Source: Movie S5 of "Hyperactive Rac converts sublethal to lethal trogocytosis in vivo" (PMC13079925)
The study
The authors film living Drosophila egg chambers, in which somatic follicle cells surround 15 large nurse cells and an oocyte. They ask how border cells, a small group of follicle cells that normally migrate between the nurse cells at stage 9, interact with them, and what changes when the border cells express an activated form of the small GTPase Rac.

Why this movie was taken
It is the high-magnification control for movies of border cells expressing activated Rac. Here slboGal4 drives the control transgene UAS-LacZ (label "LacZ"). Green: border cell membranes (slbo4x-PH-EGFP). Cyan: nurse cell membranes (UMAT-Lyn-TdTomato). Magenta: histone in nuclei (Ubi-Histone-RFP). Single panel; each frame is a maximum z projection, one every 6 min, with a printed clock from 0 to 204 min. Colours were separated by spectral unmixing, so brightness cannot be compared between movies. Scale bar 20 µm.

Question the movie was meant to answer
In the control, what do the border cells do over time, and what, if anything, happens to the neighbouring nurse cell membranes and nuclei?

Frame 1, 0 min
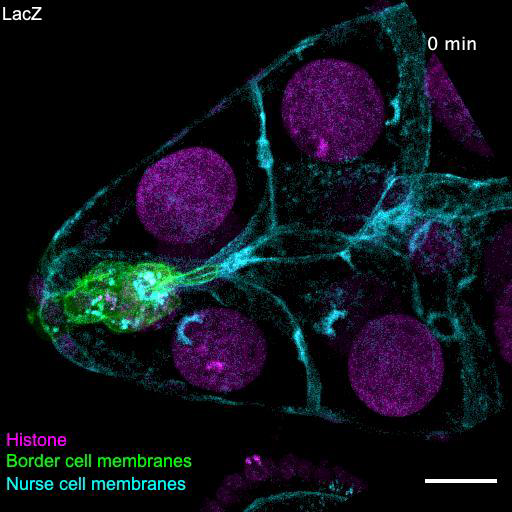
This is the anterior part of a stage 9 egg chamber, where border cells are leaving the follicular epithelium to travel between the nurse cells toward the oocyte, which lies beyond the field. In earlier work, oocyte-derived ligands acting through the receptors PVR and EGFR raise Rac activity at the cluster's front. Rac drives actin-based protrusion there, while E-cadherin gives the cells grip on nurse cell membranes. With LacZ expressed instead of activated Rac, this egg chamber should show normal migration and what it does to the nurse cells.

The cluster is still near the anterior tip but already polarised: PH-EGFP outlines a rounded group of cells extending a tapered, multi-stranded protrusion about 15–20 µm into the seam where nurse cells meet. The nurse cells look healthy, with continuous Lyn-TdTomato borders and large, rounded polyploid nuclei showing no collapse or fragmentation. The curved, bright membrane structures near some nuclei are probably ring canals or membrane folds.

Bright Lyn-TdTomato clumps overlap the cluster, most strongly near its leading side. Border cells may have taken up bits of nurse cell membrane even with normal Rac, but a projection cannot exclude nurse cell membrane lying above or below them.

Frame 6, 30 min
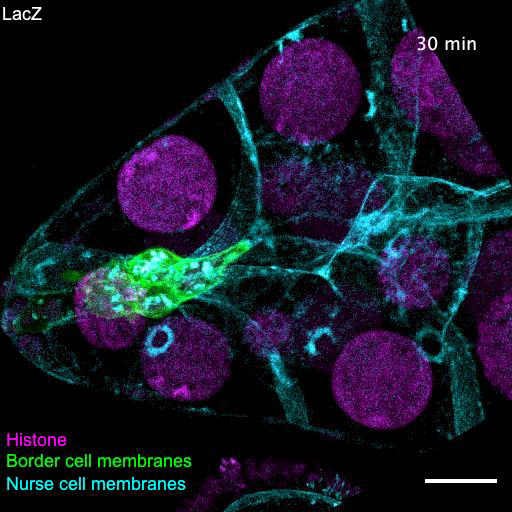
The cluster is now advancing as a unit: its body has moved roughly 15–20 µm deeper between the nurse cells, after allowing for drift of the whole egg chamber. The first slender protrusion thinned and had shortened by 12 min, then a broader front pushed out, briefly forked, and resolved into a single tapered lead. That lead angles off the central path and has reached the nurse cell junction at the mouth of a side seam. This replacement fits repeated Rac-driven protrusion, with traction probably through E-cadherin; in other work, multicellular junctions offer the easiest space to enter. The rear drew out and then let go of the anterior epithelium, where only faint PH-EGFP-labelled strands remain.

The nurse cells part around the cluster, their borders otherwise continuous and their nuclei round. Lyn-TdTomato clumps travel with the border cells, strengthening the case that they are carried on or inside them, probably as engulfed nurse cell fragments. One curved membrane structure now appears as a complete ring, supporting a ring canal.

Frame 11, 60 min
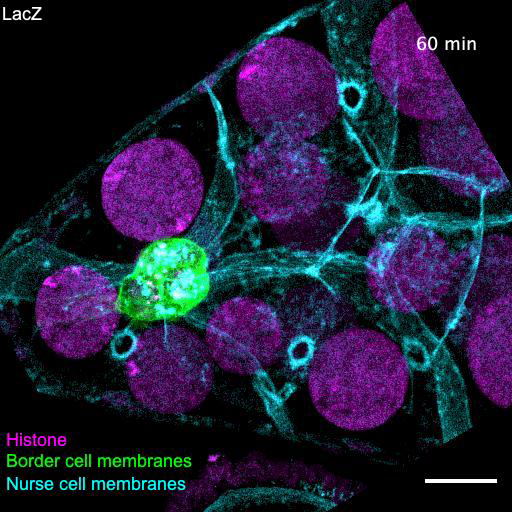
The cluster has paused its forward reach and rounded up. Its leading protrusion broadened and frayed into short spikes by 36–48 min, then withdrew. By 60 min the front lay about 7 µm further back, allowing for drift, while the rear had moved forward about 15 µm, so the body's net advance was modest. This fits front adhesions letting go while actomyosin contraction gathers the cells, as in the tumbling phases known from other work. Polarity probably has to be re-established before the next advance.

The border cells also made a brief side protrusion at 36 min; afterwards a thin Lyn-TdTomato line extended from that flank, perhaps nurse cell membrane drawn out by adhesion. The nurse cell nucleus behind the cluster shifted several micrometres anteriorly, perhaps as that nurse cell adjusts to the cluster's passage.

Lyn-TdTomato clumps stayed within the PH-EGFP outlines as the cells rearranged, strengthening the uptake interpretation. Even so, nurse cell borders remain continuous and their nuclei round.

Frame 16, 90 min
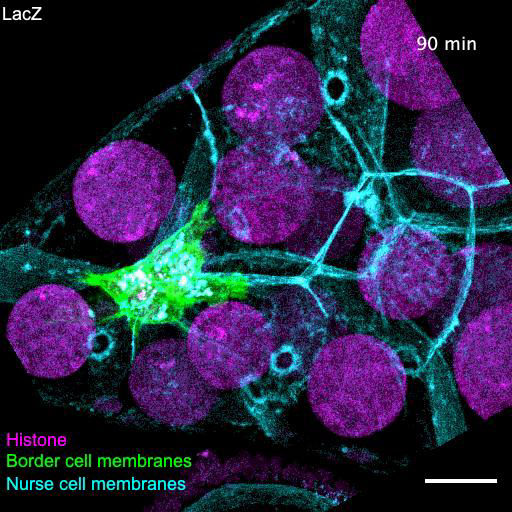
The border cells have ended their rounded pause and are probing several seams between nurse cells at once. Small extensions appeared by 66–72 min, the front frayed by 78 min, and by 84–90 min it had split into two long arms. One follows the central path toward the next nurse cell junction, now about 13 µm nearer its tip; the other enters a side seam. This probably means Rac-driven actin assembly has restarted before one leader dominates. The body has advanced only about 5 µm after allowing for drift, so exploration outpaces traction.

A broad flank protrusion peaked around 78–84 min, then narrowed, while a pointed rear extension grew. Border cell membrane now overlaps the thin Lyn-TdTomato line at that flank, so the line may be a nurse cell border guiding protrusion, rather than membrane pulled out as I suggested.

The Lyn-TdTomato material remains in the cluster body as smaller, more scattered clumps and is sparse in the arms, consistent with internalised fragments. Nurse cell nuclei shift slightly but stay round, and their borders remain largely continuous.

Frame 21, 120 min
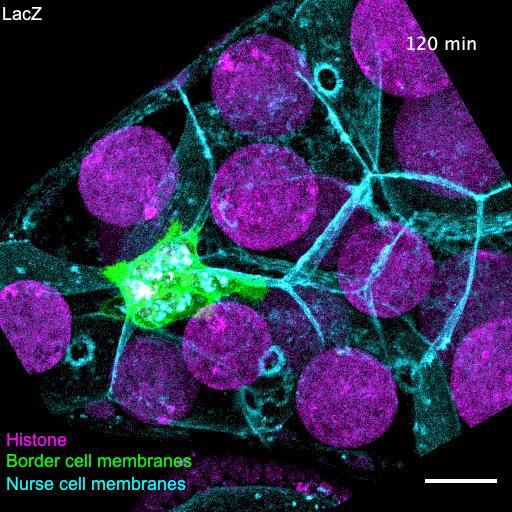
The border cells have resolved their competing directions: the arm in the side seam thinned by 102 min and had mostly withdrawn by 108–114 min, while the central arm persisted. Its tip is now about 5 µm from the next nurse cell junction, compared with roughly 15 µm before. This fits one leader winning, probably through stronger guidance-receptor and Rac signalling at its front, with tension restraining the other cells. Short spikes at the former side arm by 120 min show that probing has not stopped entirely.

The long rear extension pulled in mainly between 108 and 114 min, making the body compact and bringing it only modestly forward, so the rear is catching up with the front.

Lyn-TdTomato clumps now also occupy the base of the leading arm, as expected for internalised material moving with the cells. The thin flank line reaches the outer epithelium, confirming it is probably a nurse cell border. Neighbouring borders remain continuous and nuclei round, even beside the leading arm.

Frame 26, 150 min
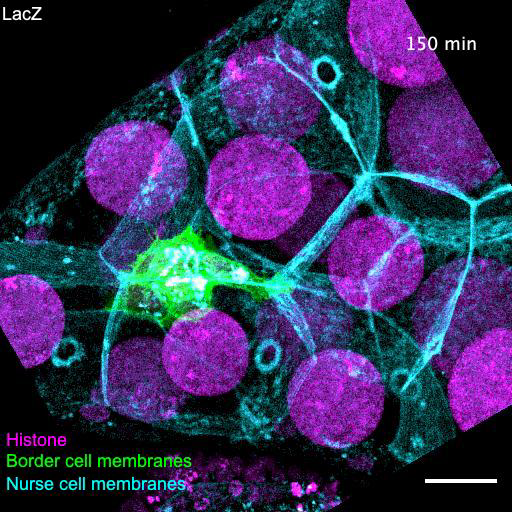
The border cells have made contact with the next nurse cell junction, but only after losing their lead and rebuilding it. The central arm shortened from 126 min until its tip lay about 10–12 µm from the junction at 138 min. A thinner arm then grew along the same seam by 144 min, and at 150 min its PH-EGFP overlaps the junction. My earlier "one leader winning" was therefore too early: front adhesions probably slipped before renewed Rac-driven actin growth found a firmer hold. A pointed side protrusion at 144 min, reduced to short spikes by 150 min, shows that competing leads are still being withdrawn.

The body has advanced only about 5 µm. At its rear, nurse cell borders now meet in a sharp vertex, suggesting that these cells re-close their seam as the cluster passes. The nucleus beside the cluster slid about 5 µm anteriorly yet remains round, perhaps displaced by cytoplasm making way. Lyn-TdTomato clumps remain with the border cells, though a border crossing them in projection adds to that signal.

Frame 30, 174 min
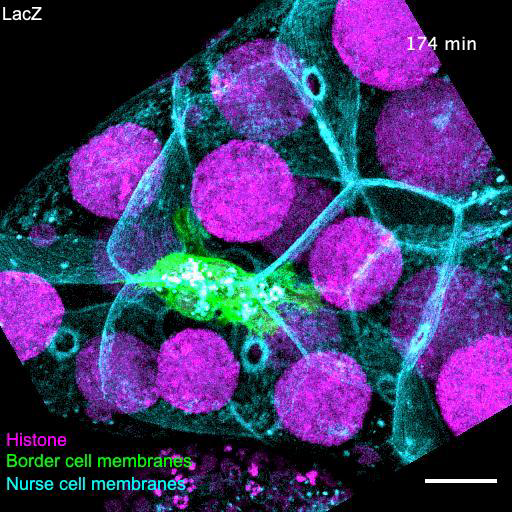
The border cells have turned their junction contact into real advance, so the new front hold probably bears traction. By 156 min the tip had crossed the junction, and it then broadened into a spiky fan reaching about 15 µm beyond it by 174 min. The body followed, mostly after 156 min, moving about 12 µm allowing for drift and becoming spindle-shaped as it squeezed into the gap. Actomyosin contraction probably helped draw in the broad rear.

The nurse cell vertex behind the cluster moved several micrometres forward with the tapered rear, supporting seam closure or a pull through adhesion. Nurse cell borders remain continuous, but the nuclei have begun to change together: those that can be followed have narrowed by about 3–9% since 150 min, and some outlines are turning slightly scalloped. Nuclei well away from the cluster shrink too, so border cell contact is an unlikely cause; mild chromatin compaction under culture or light stress is my guess. The nucleus beside the cluster also shifted sideways by about 5 µm.

A broad flank protrusion at 156 min was largely withdrawn by 162 min; another then grew into that side seam, so probing persists even during productive migration.

Lyn-TdTomato now appears as discrete puncta, some ring-like, including in the front beyond the junction and away from obvious nurse cell borders. This strengthens the case for vesicles of engulfed nurse cell membrane inside border cells.

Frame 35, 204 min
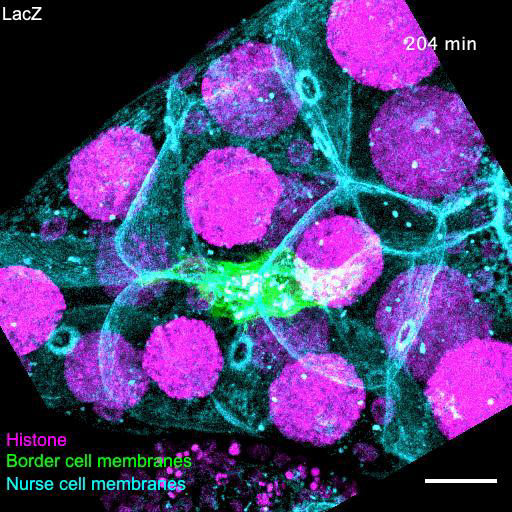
The border cells are now carrying most of the cluster through the junction, though part of the rear lags. The flank protrusion in the side seam withdrew by 192 min; another on the opposite flank reached toward a ring canal, then pulled in by 198 min. The bulk of the rear advanced about 15 µm, mostly by 192 min, while the front broadened from 192 to 204 min. This fits traction at a well-anchored lead, with rear contraction bringing the body forward. By 198–204 min a thin PH-EGFP-labelled tail stretches 15–20 µm back, almost to the nurse cell vertex; probably a following cell has not yet let go.

PH-EGFP now overlaps nearly half of the next nurse cell nucleus without denting it, so the front probably lies above or below it. Behind the cluster, nurse cell borders form a single lengthening line, as expected if the seam closes, but the tail overlies it, so closure is probably incomplete.

The nurse cell nuclei have kept shrinking: those that can be followed are about 6–12% narrower than at 144 min, with scalloped outlines, both near and far from the cluster. None has collapsed or fragmented. Lyn-TdTomato puncta remain concentrated in the border cells, but specks scattered across the nurse cells more than doubled between 168 and 192 min, so not every punctum need be engulfed membrane. These border cells displace their neighbours without visibly breaking them, while the germline as a whole shows signs of mild stress.

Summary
Border cells migrate as one cluster, replacing protrusions, pulling on nurse cell surfaces and drawing in the rear. Known mechanisms are guidance-receptor and Rac signalling (PVR and EGFR place Rac activity in protrusions and in contractile cables; PMC9556596), E-cadherin adhesion and actomyosin contraction; none was measured here. At 0 min the cluster was polarised near the anterior tip, and by 30 min it had largely left the epithelium, its lead angled toward a side seam. It rounded up around 60 min, probably after losing front adhesion. At 84–90 min it extended arms into two seams. The side arm had mostly withdrawn by 114 min, but the central arm also shortened before regrowing to the next nurse cell junction at 150 min. This contact was followed by real advance: the front spread beyond the junction by 174 min, and most of the cluster was passing through by 204 min, trailing a thin tail. Net travel was roughly 60 µm after allowing for drift, about 0.3 µm/min. Nurse cells parted ahead and appeared to close behind. From about 150 min, nurse cell nuclei near and far shrank slightly and became scalloped.

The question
Control border cells migrate between nurse cells in bouts of probing, pausing and advancing. They displace nurse cell borders and perhaps shift nearby nuclei, without visibly breaking borders or collapsing nuclei (0, 60, 120, 150 and 204 min). The nuclei are not unchanged, however: steady in size until about 144 min, they are 6–12% narrower by 204 min. Distant nuclei shrink too, so this does not look like local attack. By contrast, in an activated-Rac movie of the same study some nurse cell nuclei break into condensed clumps by 114 min. Lyn-TdTomato clumps and puncta travel with the cluster from 0 min, suggesting uptake of nurse cell membrane. Projection overlap or imperfect unmixing could contribute here, since the puncta also carry histone-channel signal; but in the study's single-plane control movie, similar puncta lie inside individual border cell outlines. Small membrane tears could be missed. One control egg chamber cannot show what activated Rac changes.

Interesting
1. Control border cells probably engulf small pieces of nurse cell membrane, so nibbling may accompany normal migration. Confidence is fairly high that the material is inside the cells, given the single-plane control, and moderate that they nibble it off. Lysosome markers, and blocking Rac or engulfment receptors such as Draper in border cells, would test this.

2. Nurse cells seem to reseal behind the cluster: a sharp vertex at 150 min becomes a lengthening border by 204 min. I am moderately confident in closure, because a PH-EGFP tail overlies that line at 198–204 min, and less sure of its cause, which could be nurse cell adhesion or pulling by border cells. E-cadherin imaging and laser cuts of that border or the cluster's rear would separate these.

3. The preparation may be declining late in the movie. In the neighbouring egg chamber, an orderly row of follicle cell nuclei is joined by bright, condensed histone bodies from about 126 min, which become many by 174 min. Nurse cell nuclei in the filmed chamber then shrink and scallop from about 150 min, and Lyn-TdTomato specks multiply from about 180 min. Nuclear size held steady over 126 min in the study's whole-chamber control, but that movie ends before the change appears here. I am confident in the shrinkage, and have low to moderate confidence that culture or light stress causes it, because the depth in view also drifts. A caspase reporter and unilluminated control chambers would test it. Mild late nuclear shrinkage alone should not be credited to activated Rac.

